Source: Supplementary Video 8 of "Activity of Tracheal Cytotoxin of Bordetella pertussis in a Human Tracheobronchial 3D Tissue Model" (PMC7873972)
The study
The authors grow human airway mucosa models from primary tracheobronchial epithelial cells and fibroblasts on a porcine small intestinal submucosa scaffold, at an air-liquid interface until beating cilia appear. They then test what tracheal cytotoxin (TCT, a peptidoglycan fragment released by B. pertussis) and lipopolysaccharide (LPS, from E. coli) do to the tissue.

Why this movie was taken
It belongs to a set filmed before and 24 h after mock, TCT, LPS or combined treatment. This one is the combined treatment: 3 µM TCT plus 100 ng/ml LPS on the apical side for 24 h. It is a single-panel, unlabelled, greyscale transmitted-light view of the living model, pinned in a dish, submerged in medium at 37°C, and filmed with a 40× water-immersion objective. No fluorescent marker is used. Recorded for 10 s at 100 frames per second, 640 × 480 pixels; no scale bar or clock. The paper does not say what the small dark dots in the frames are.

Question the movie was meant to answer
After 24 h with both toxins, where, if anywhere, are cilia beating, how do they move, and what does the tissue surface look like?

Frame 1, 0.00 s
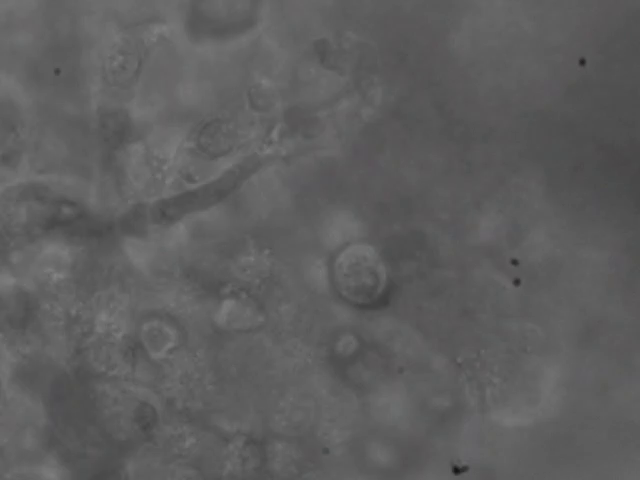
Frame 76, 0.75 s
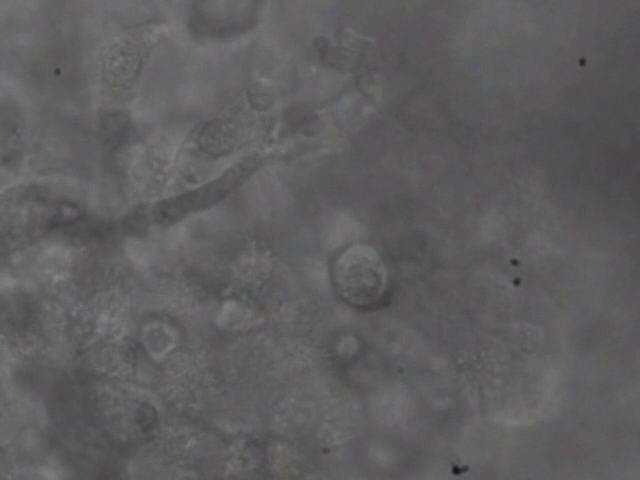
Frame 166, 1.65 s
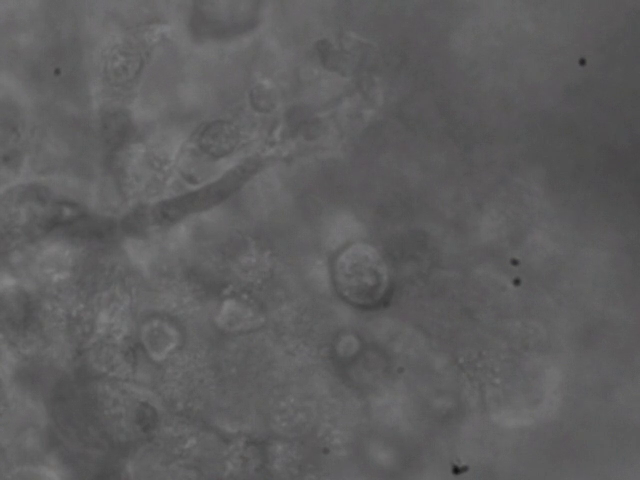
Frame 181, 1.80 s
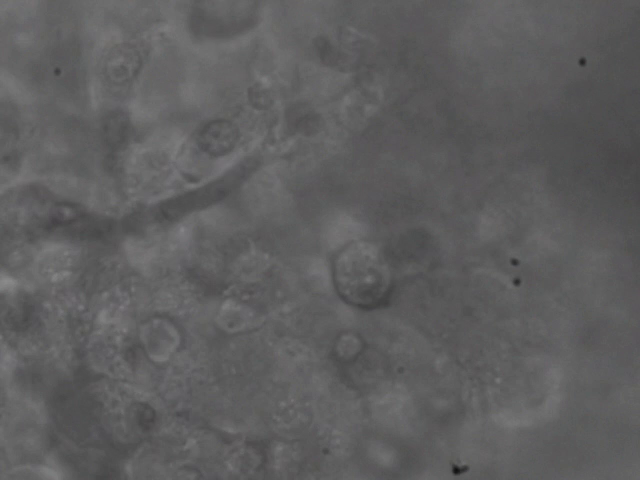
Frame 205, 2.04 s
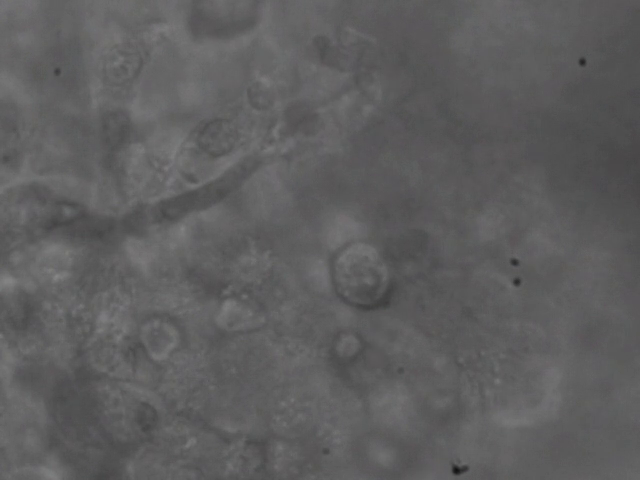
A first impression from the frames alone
A flap of nucleated epithelium and two areas separate from it share one 8.5 per second rhythm, while the rounded cell between them stays still. Frames: the flap swings as one hinged sheet at about 8.5 per second throughout. The pale area below the rounded cell and the nearer haze flicker at the same rate, while the rounded cell shows only the tremor of the whole field. Other patches run at 4.4, 5.5-6.1 and 11.4, so this is not dish vibration. Established: cilia can synchronise through fluid or elastic coupling. Inference: the usual reading is that one tuft pushes a passive flap. The reverse is also possible: a half-detached sheet could link otherwise separate ciliated cells mechanically and hold them at one rate. Cilia on the flap's own hidden surface could also drive it. In either case, tissue damage would create a new, non-transporting use of ciliary power that might keep straining the remaining attachment.

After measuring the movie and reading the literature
One cilia rhythm swings a loose tissue flap
In one film of airway tissue damaged by two bacterial toxins, a half-loose sheet of cells swings in step with a beating area nearby, and its free edge also carries the faster rhythm of a second area, so it is more likely being pushed about than setting the pace for the cilia.

The tests that would settle cause, cutting the flap or stopping cilia locally, cannot be done on this film. What follows is one flap in one movie.

After a day with both toxins much of this field is still. A torn sheet of nucleated cells hangs along a dark band, with a few small areas that flicker. The first reader said the sheet and two areas away from it share one rhythm. The pixels confirm this: all peak at 8.48 Hz and slip no more than 0.04 cycle over about 80 beats. Of 20-px tiles, 39 of 40 in the middle and free edge of the flap and 19 of 21 in haze and lower pale area lock to the pale area, against 0 of 77 in still tissue and 1 of 9 on the rounded cell. Near the hinge only 3 of 20 pass, so the claim holds for the swinging part. The dark dots are dust on the camera or optics and control for nothing in the dish.

The more interesting idea, that the sheet ties separate ciliated cells together, is poorly supported. Pale area and haze adjoin as one locked island, so one small ciliated area may suffice. The flap's free edge also moves at 11.4 Hz, in lock with an area at the right (19 of 20 tiles, then 6 and 0 of 20 towards the hinge), yet 0 of 24 tiles there take up 8.5 Hz. A sheet that carries two rhythms while the second source does not yield looks like a follower. The flap's phase corrects towards the pale area more than the reverse.

Some results pull the other way. Flap amplitude tracks the pale area's frequency (r -0.55 against 0.44 expected), so feedback is possible. Correction slopes are biased by noise. A structure at the top carries a larger 11.4 Hz share although farther from its source. Lags gave no stable leader. Cilia are not resolved and the flap's underside is unseen, so hidden cilia remain possible. No tearing is seen in 10 s; strain on the attachment is speculation.

None of five other movies shows such a flap; the same treatment cannot be checked again. The source text and figures read do not describe the motion. Cilia spinning whole spheroids are known, so this is a new instance of familiar physics. Inference: a grey-level frequency map alone cannot separate a swinging sheet from cilia, though the authors say they measured only intact ciliated cells.

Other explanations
1. The flap links separate ciliated cells and holds them at one rate. For: 8.5 Hz locking across islands; flap amplitude relates to pale's frequency (-0.55). Against: pale, pale2 and haze adjoin as one locked island (about 47 tiles) apart from the flap (163); 0/24 far-haze tiles follow 8.5 Hz although 19/20 edge tiles follow 11.4 Hz; pale hardly corrects towards the flap. About 10%.
2. Cilia hidden on the flap drive it and impose 8.5 Hz on the haze. For: largest motion is at the flap; underside unseen. Against: standing, near-sinusoidal flap motion, less steady amplitude, correction direction. About 14%.
3. Out-of-focus flap or haze projects light changes onto the other areas. For: pale is blurred and dipole-like. Against: haze phases spread, stronger harmonics, a gap in the map. About 4% as the whole cause, more as a contributor.
4. Dish, focus or camera vibration. For: tissue everywhere has a broad 4-9 Hz tremor including about 0.13 px near 8.6 Hz. Against: 0/77 left-tissue tiles locked. About 1%.
5. Independent oscillators with similar rates. Against: drift no more than 0.04 cycle and shared wander. About 1%.

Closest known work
Nearest opened: PMC5364668 (passages): cilia on healthy airway spheroids spin the whole spheroid; same idea that cilia move tissue, but free bodies in steady rotation. PMC9940908 (passages): zebrafish ciliated cells synchronise only locally (coherence falls by 20-30 um), domains grow with viscosity; same kind of measure, intact tissue, no passive sheet. PMC4113993 (opening passages): separate Volvox cells lock through fluid alone, less at distance; two active flagella, no flap. PMC7545929 (passages): scores extruded cells and dyskinetic edges in brushings; no driven motion. PMC7873972 (source): same sample, not this motion. Left as new: one attached, damaged flap whose free edge carries the rhythms of two areas at once.

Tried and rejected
Dark dots as vibration control: dust. Lag of phase wander: +0.1 to +0.3 s for the flap in places, but -0.8 s at the search edge in the first half; haze lag also unstable; rejected. One-direction displacement tracking gave weak haze locking (0.74) because of tremor and mixed phases; the pixelwise component gave 0.997. Locking value alone at 11.4 Hz was weak (time-reversed null 0.93), so phase wander and shifted nulls were added. A looser threshold (0.85) linked distant patches in control movies too; the stricter one was used. Claim that the whole flap is locked: narrowed after 3/20 left-end tiles passed.

